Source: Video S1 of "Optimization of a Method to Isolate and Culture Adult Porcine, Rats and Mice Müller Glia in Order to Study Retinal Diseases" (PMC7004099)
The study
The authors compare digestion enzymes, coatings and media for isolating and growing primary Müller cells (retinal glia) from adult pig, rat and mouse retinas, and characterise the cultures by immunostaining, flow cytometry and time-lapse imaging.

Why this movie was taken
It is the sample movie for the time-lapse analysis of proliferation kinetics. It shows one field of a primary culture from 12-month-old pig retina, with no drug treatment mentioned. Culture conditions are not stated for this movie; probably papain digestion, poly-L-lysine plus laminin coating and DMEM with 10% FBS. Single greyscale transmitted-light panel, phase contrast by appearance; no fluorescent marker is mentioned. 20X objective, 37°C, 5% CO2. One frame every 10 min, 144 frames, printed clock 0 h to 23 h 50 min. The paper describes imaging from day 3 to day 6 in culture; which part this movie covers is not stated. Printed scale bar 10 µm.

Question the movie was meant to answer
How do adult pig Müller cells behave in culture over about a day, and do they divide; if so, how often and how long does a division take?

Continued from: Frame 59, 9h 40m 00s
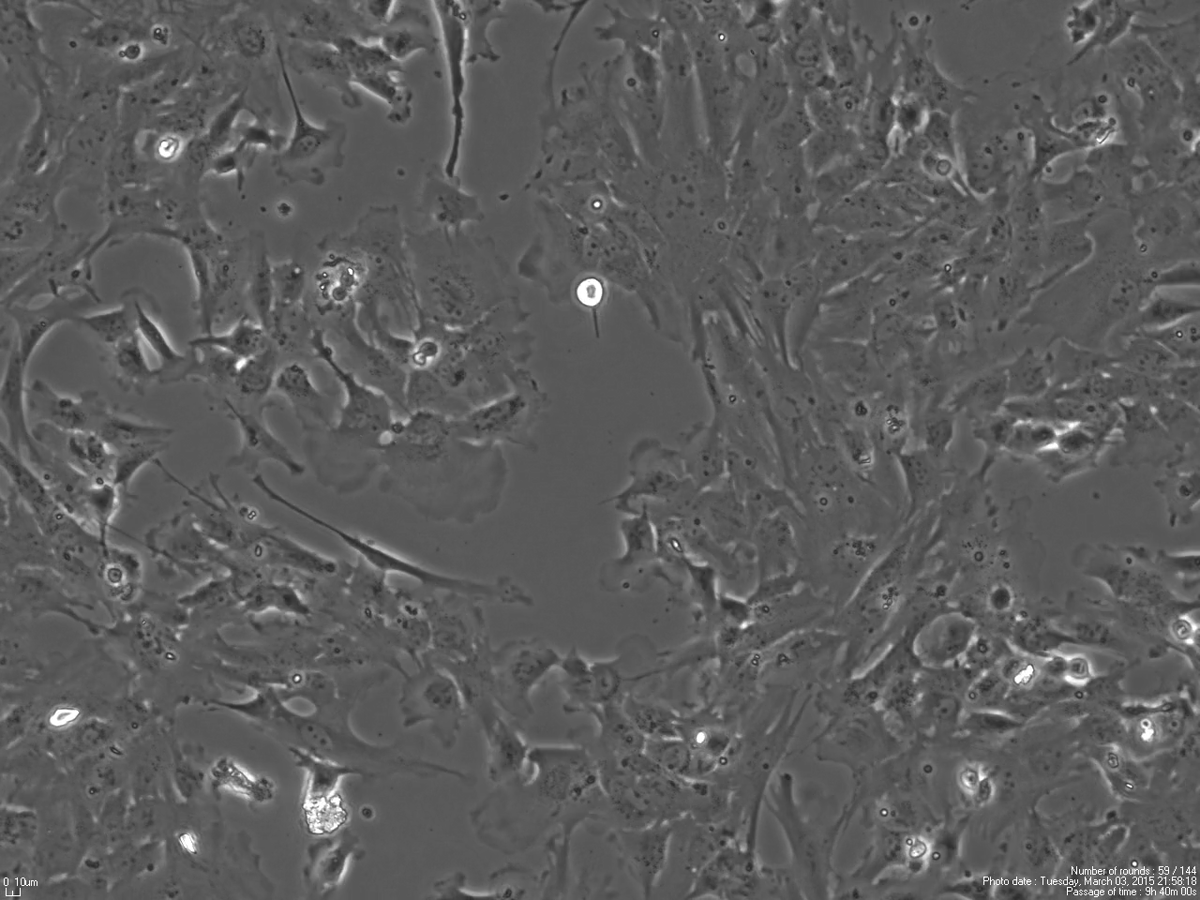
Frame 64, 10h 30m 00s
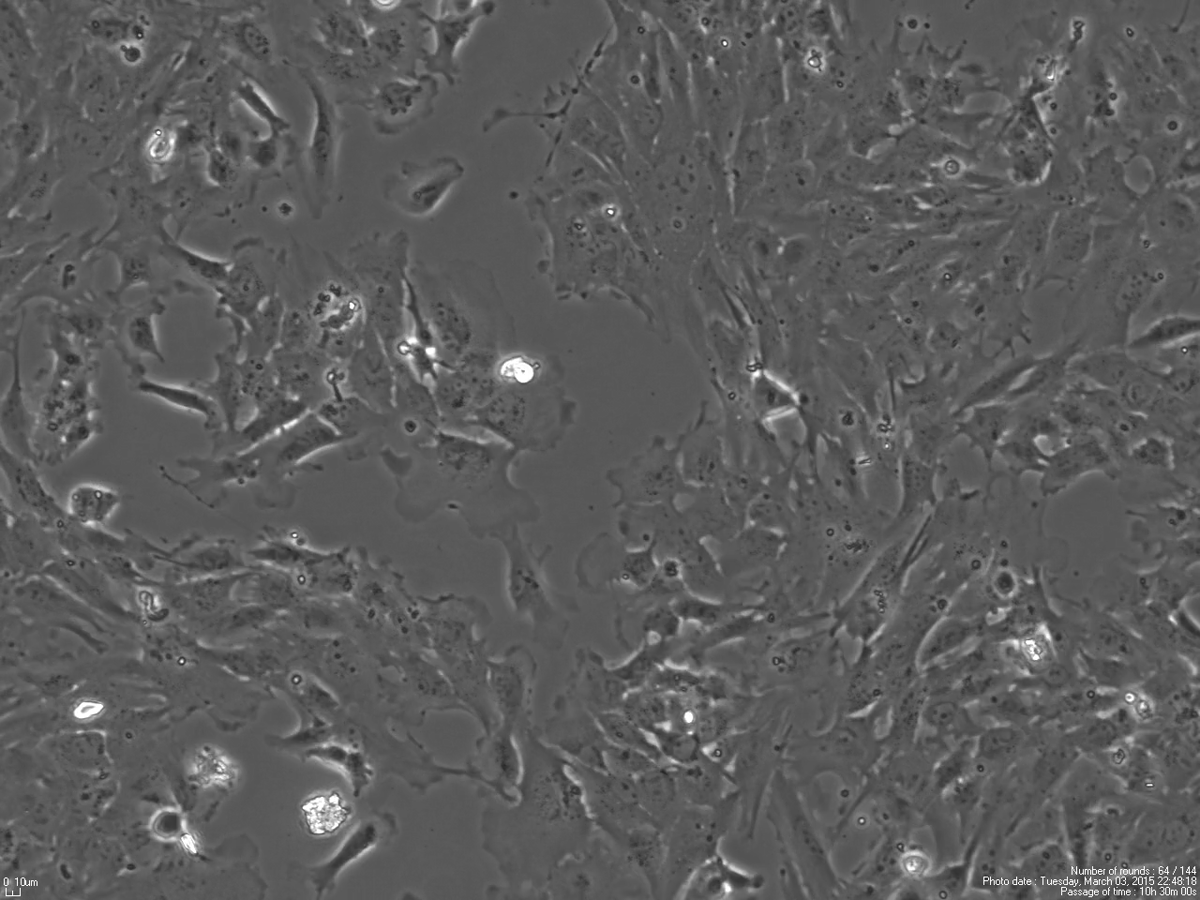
The cells keep dividing, and one division has a clear full sequence. In the right-hand sheet, a cell contracted by 10 h, was a bright doublet at 10 h 10 min and a flattening pair by 10 h 20 min. In the lower-left sheet, a sphere present at 9 h 50 min elongated by 10 h 10 min and was flattening by 10 h 20 min, probably another division. A fresh bright-edged doublet in the right-hand sheet is a likely cytokinesis.

The shed sphere differs: it alternated between two-lobed and round, left its anchorage and now lies on the left central cluster, with small blebs and no spread daughters. Its crossing probably reflects drift while barely attached. After about two and a half hours, death or failed mitosis looks likelier than normal division.

The bipolar cell reeled in its long rear process within about 20 min, probably through actomyosin contraction and adhesion release, then spread into the gap and now meets that cluster's lamella. Another cell above the cluster has broken free and polarised.

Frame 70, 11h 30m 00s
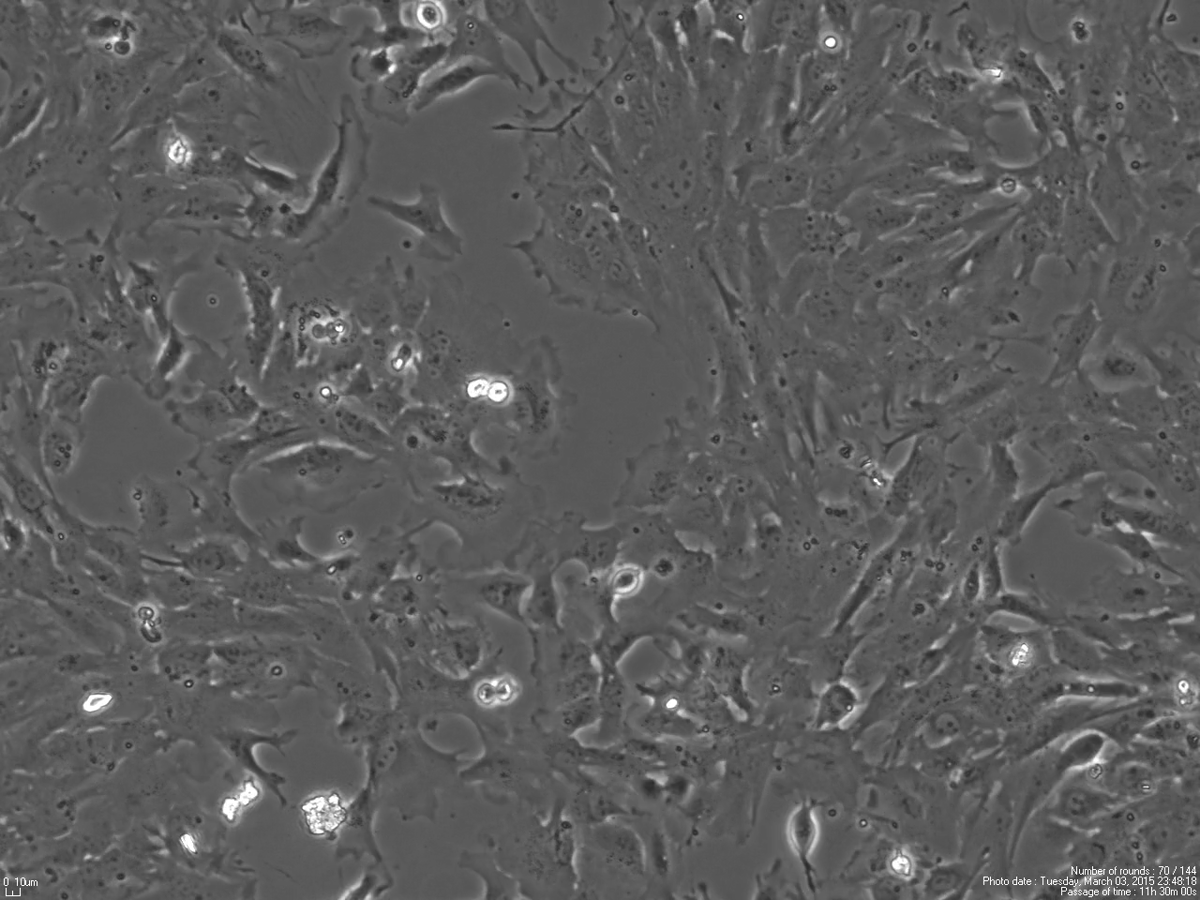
The cells keep dividing, and together they have largely closed the gap beneath the left central cluster. Where the lower cluster meets the central group, a cell contracted by 11 h 10 min, was a sphere at 11 h 20 min and is now a doublet, so rounding to splitting takes about 10–20 min. At the upper margin of the lower-left sheet, a cell rounded by 10 h 50 min and lay flat again by 11 h 10 min, probably as a pair. The pending doublet in the right-hand sheet also flattened. A newly rounded cell in the central group awaits scoring.

Advancing lamellae, probably actin-driven, and a polarised cell crossing the gap now link all three groups. The isolated cell above shrank by 11 h, then respread with several processes and no daughter, consistent with a contraction cycle rather than mitosis.

The shed body has become two clear spheres, both unspread. That reopens delayed cytokinesis, though fragmentation during death remains possible. The bright lower-left body also rounded, then became lobed, without resolving.

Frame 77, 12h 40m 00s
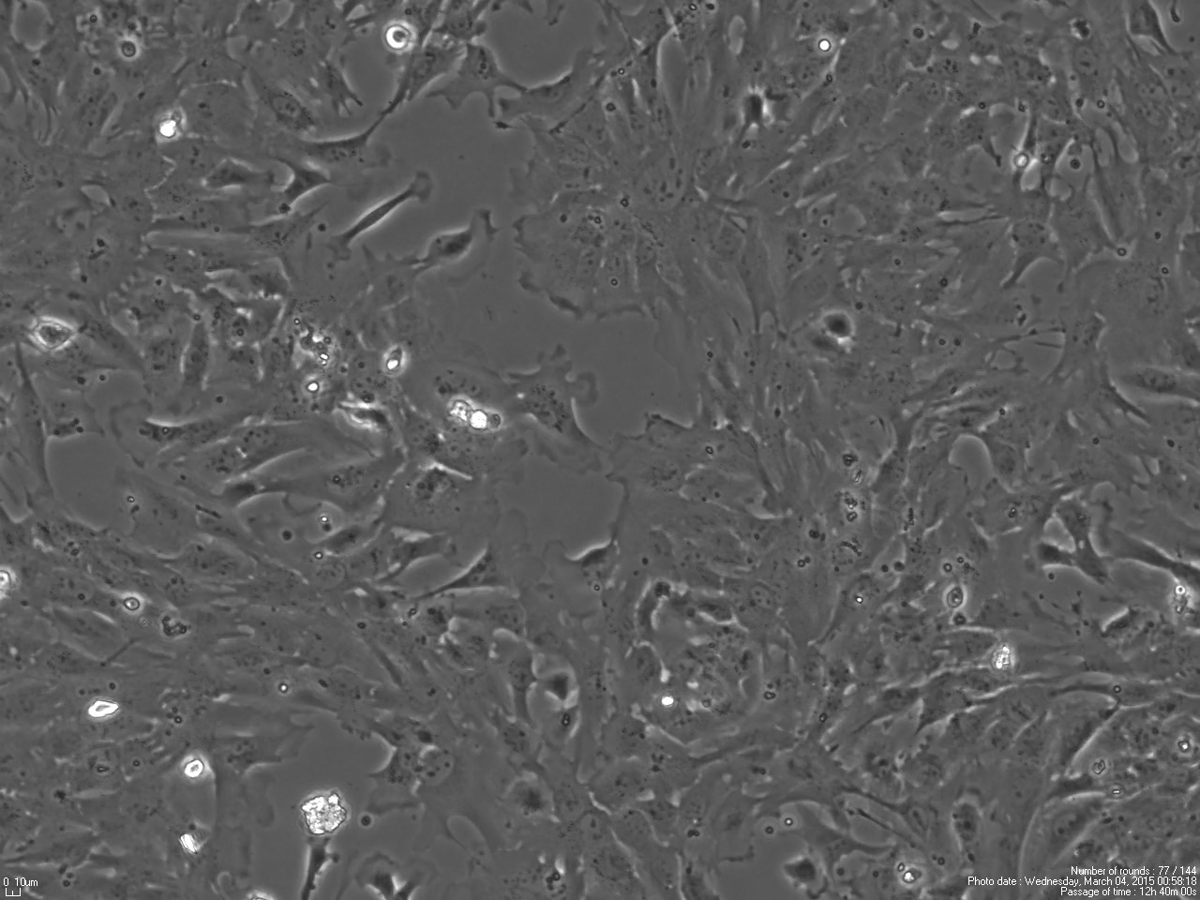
The cells divide in a tight burst where the lower cluster meets the central group. The waiting doublet had flattened by 11 h 40 min, and the newly rounded central-group cell split by then and was respreading by 11 h 50 min. Beside them, two more cells rounded, with flattened daughters at 12 h and 12 h 20 min, and another was round at 12 h 20 min, two-lobed at 12 h 30 min and flat now. Right-sheet cells follow the same course. The local clustering could reflect shared ancestry, recent space to spread, or chance.

The leading cell of the left central cluster withdrew its lamella by 12 h 20 min, then respread and now touches the central group, enclosing a gap beneath the bridge. Actin protrusion probably rebuilt the contact after contraction.

One sphere of the shed body has turned irregularly lobed and neither has spread, which weakens delayed cytokinesis and favours death. Newly contracted cells in the left sheet and cluster remain unscored.

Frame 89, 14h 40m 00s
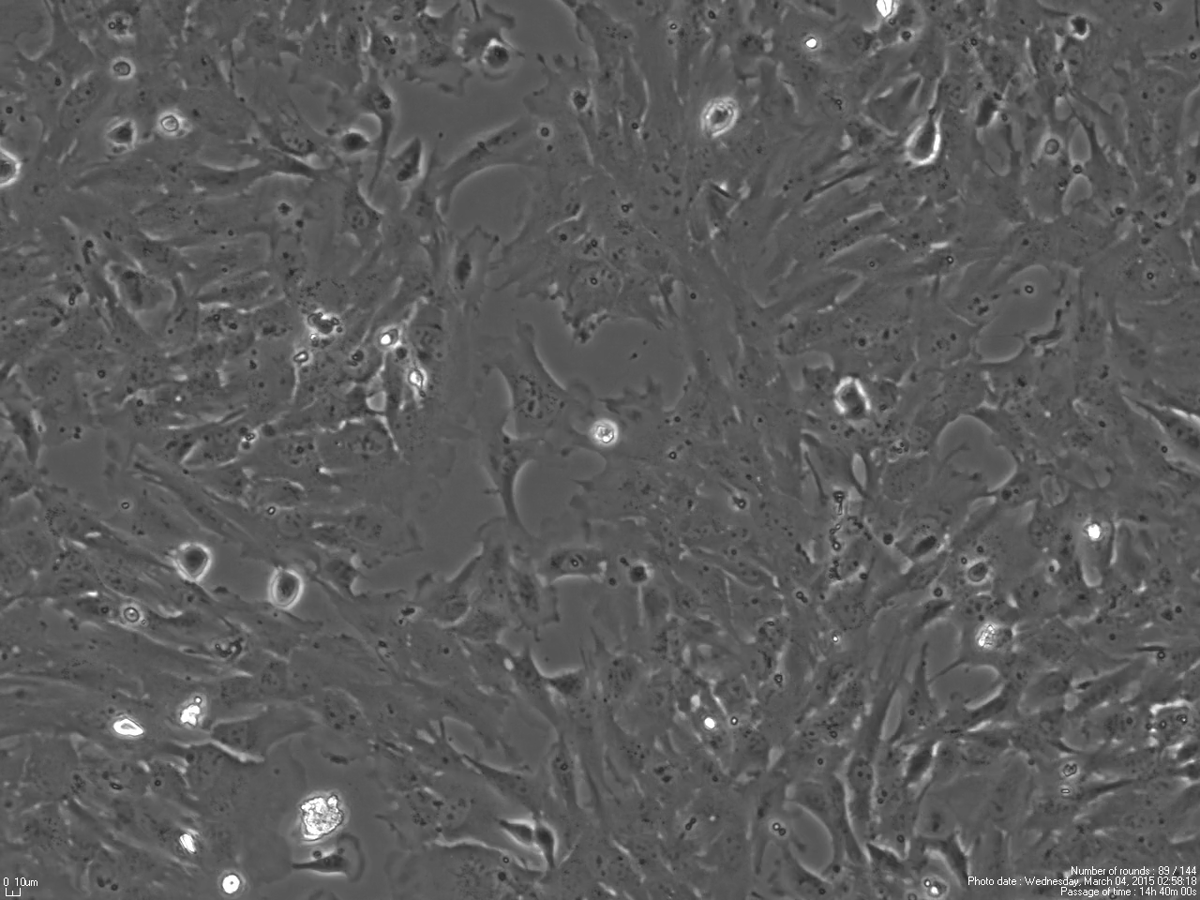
The cells keep entering mitosis across the field while their open spaces shrink. In the central group, a cell rounded by 13 h 40 min, was splitting at 14 h and lay flat by 14 h 20 min; below it, another was round at 14 h 20 min and is now a flattening pair. The left sheet's pending cell had flattened by 13 h 20 min, probably as two. Two neighbours at the lower left rounded within the last 20 min, but their outcome, like that of several right-sheet cells, is open.

In the upper gap, polarised cells have spread and lengthened to span toward the central sheet, probably by actin protrusion and new adhesion. The left central cluster's leading cells instead loosened from their own cluster, opening space behind them, while staying joined to the central group.

The shed body's spheres separated by 13 h 20 min. One drifted back over the left central cluster, round until about 14 h 20 min and irregular now; the other is probably the round body now on the bridge. Neither has spread, so failed division or death both remain possible. A second body, mostly round in the left sheet since about 8 h, behaved similarly but less finally: its two lobes had separated by 13 h 10 min, and by 14 h one lay flat and dark while the other stayed round. That partial recovery fits a long-delayed cytokinesis, though two overlying cells cannot be excluded.

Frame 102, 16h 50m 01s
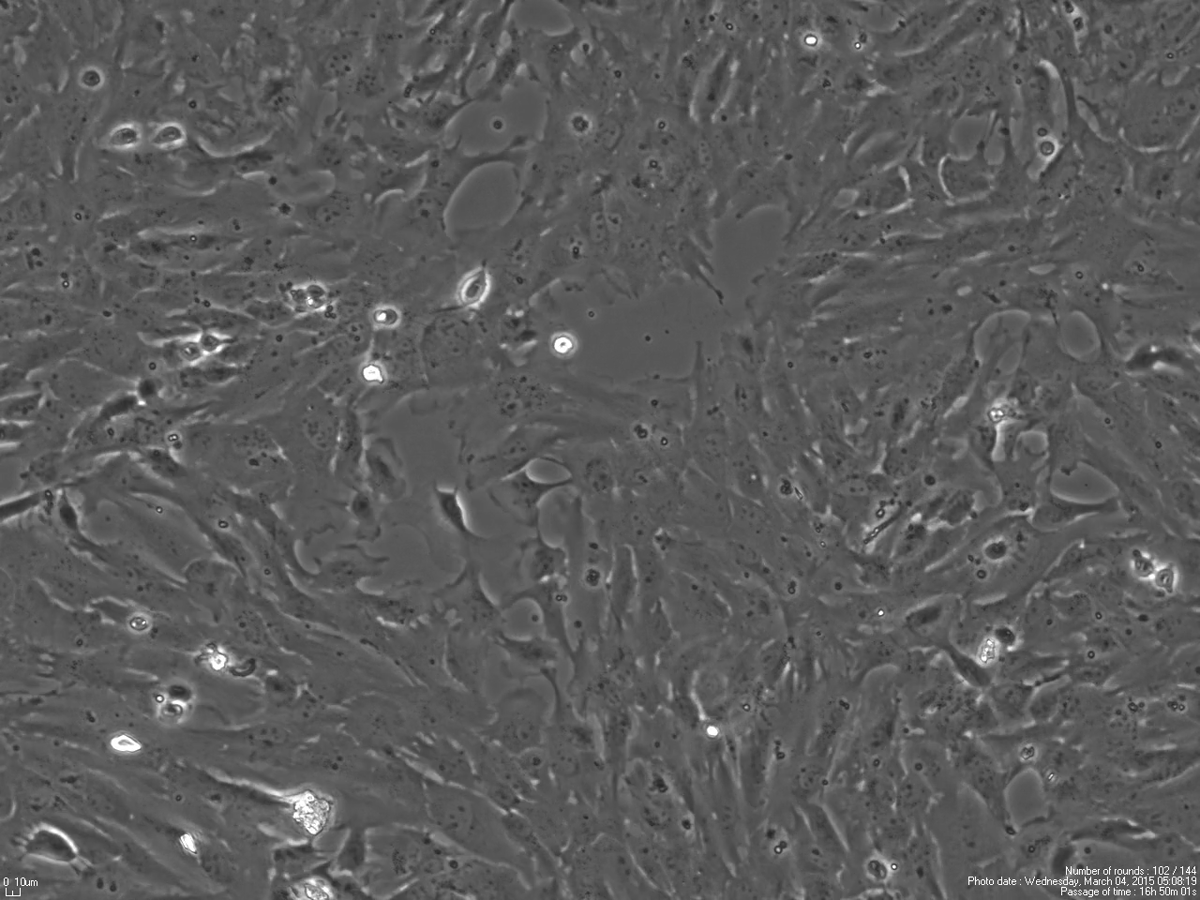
The cells keep dividing, and most pending spheres resolve as mitoses. The two lower-left neighbours had become a row of flattening daughters by 15 h, while a round cell in the right-hand sheet split into a separated pair. Between the lower cluster and central group, three cells divided in turn: one was round at 15 h 20 min and already a flattening pair at 15 h 30 min, and two neighbours were round at 15 h 40 min, splitting at 15 h 50 min and flat by 16 h to 16 h 10 min. At the left sheet's edge, another contracted by 16 h 10 min, was two-lobed at 16 h 30 min and is now two elongated cells. A lower-left doublet and a newly rounded cell above the gap await scoring.

The left central cluster's leading cells stretched into long spindles by 15 h 40 min, then shortened. The surrounding sheets have broadened the bridge, but open spaces shifted rather than closed, probably because contraction and weak junctions offset actin-driven spreading.

Of the shed pair, the half on the left central cluster rounded again by 15 h and stays bright and unspread. The half on the bridge probably crossed into open substrate by 15 h 40 min, where it stretched and showed a thin rim as if trying to attach, then was round and bright again by now. Such failed spreading suggests a living but weakly adherent cell for at least part of this time.

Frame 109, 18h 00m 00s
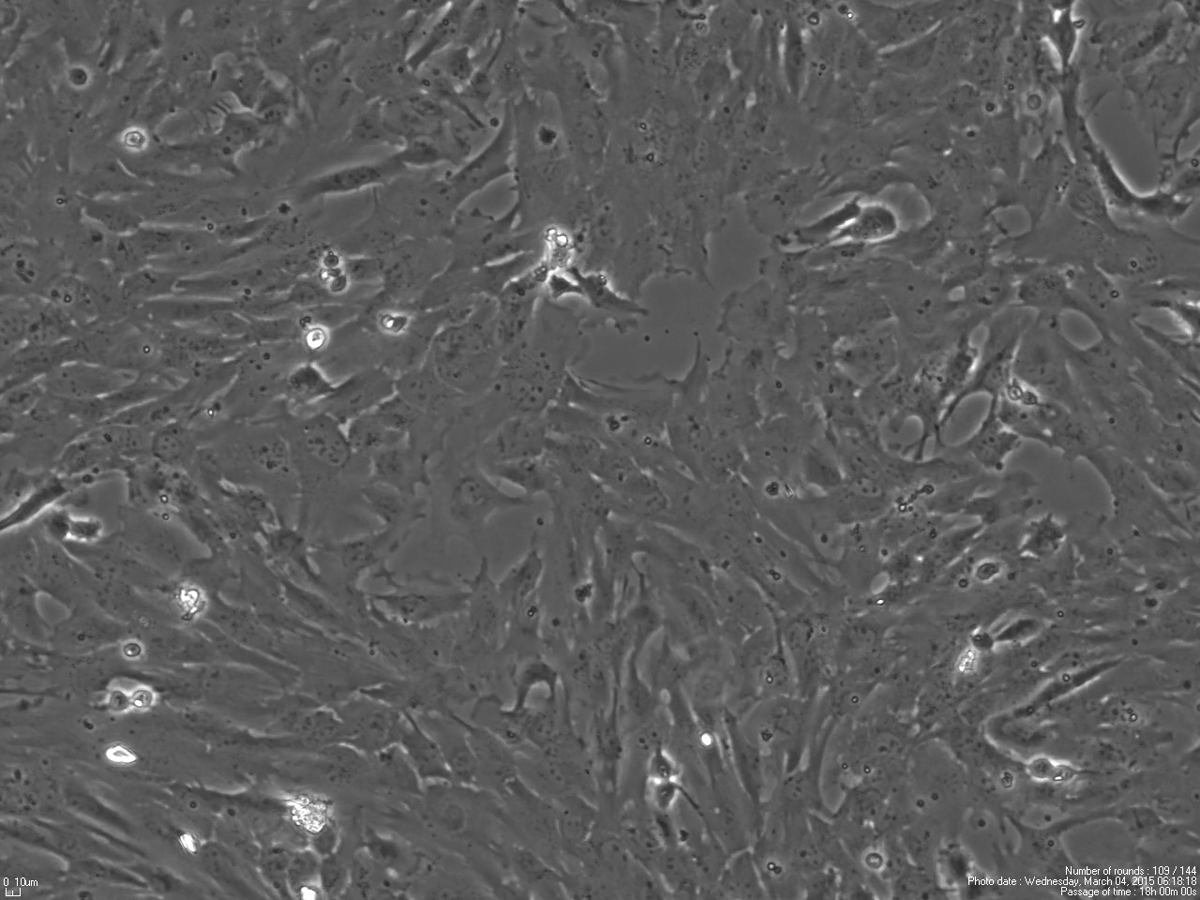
The cells keep dividing while spreading into the central spaces. Above the gap, the waiting cell was two-lobed at 17 h and had flattened by 17 h 10 min. In the upper right-hand sheet, a cell rounded at 17 h, looked two-lobed at 17 h 10 min and was flat by 17 h 20 min. In the left sheet, a doublet at 17 h 40 min is now a darker, flattening pair. Near the lower margin, two cells contracted by 17 h 40 min and have become doublets, probably in cytokinesis; the new lower-left doublet remains open.

Three polarised cells met across the lower gap at about 17 h and spread together, probably rebuilding junctions as actin extended their lamellae. Contraction reopened substrate at the upper right.

The presumed shed sphere in the gap elongated and seemed to attach again by 17 h 20 min. A blebbed cluster now sits beside contracted cells there, but its origin is unclear, so a dying neighbour is also possible. Its former partner still rides unspread over the left central cluster.

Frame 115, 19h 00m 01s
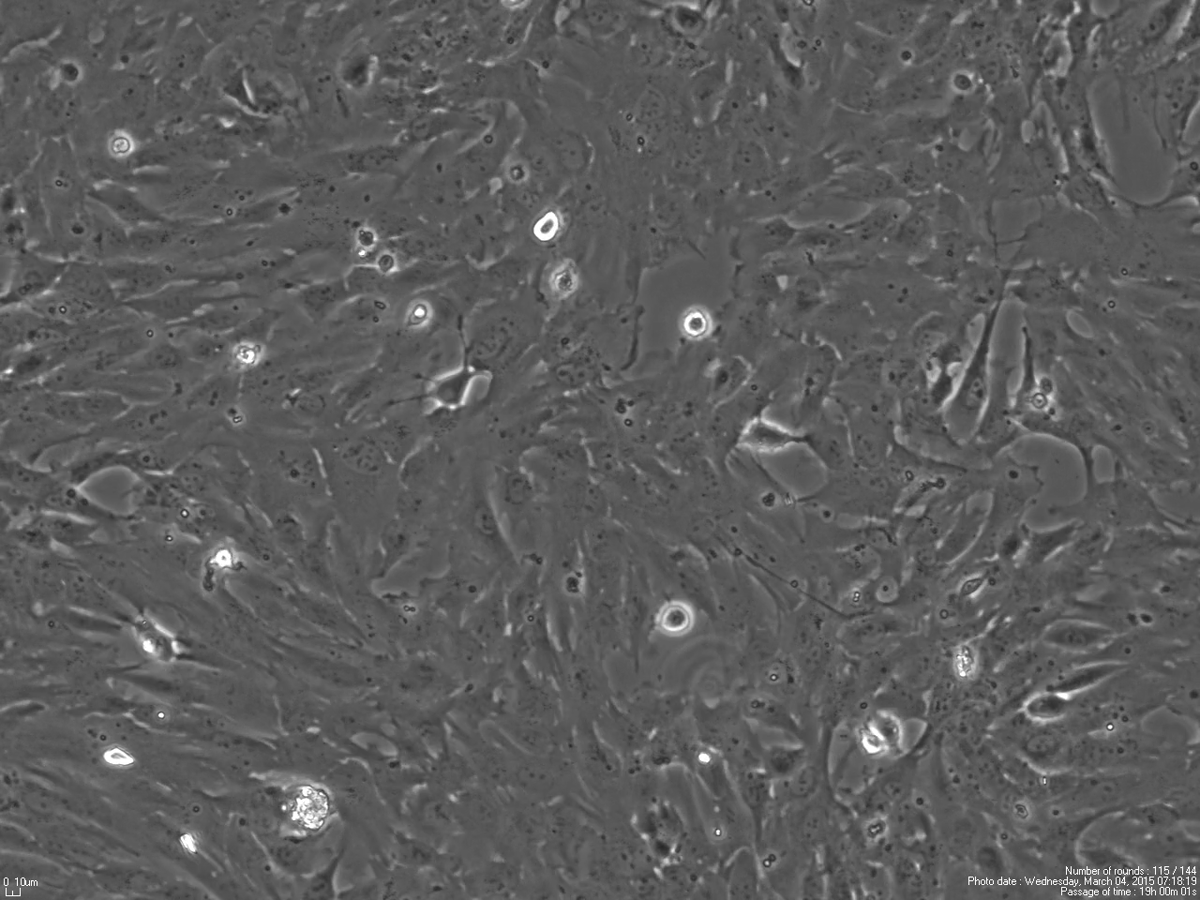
The cells divide in a dense burst, so proliferation has not visibly slowed as the sheets near confluence. The three pending doublets (two near the lower margin, one at lower left) had flattened by 18 h 20 min, supporting cytokinesis. Above the lower margin, one cell contracted by 18 h 20 min, was two-lobed at 18 h 40 min and flat by 18 h 50 min; its neighbour was a sphere at 18 h 50 min and is now splitting. Right-sheet and upper-edge cells also divide.

One contracted cell beside the blebbed cluster crawled into the upper gap as a spindle, then blebbed, rounding into a smooth sphere by now. It and a new central sphere are likely mitotic, still unscored.

That cluster has resolved into two unspread bodies, so if one is the shed sphere, its apparent attachment failed and death or arrest regains ground. Lamellae have largely filled the lower gap, while contracting cells open new spaces nearby, probably as myosin-driven tension breaks weak contacts.

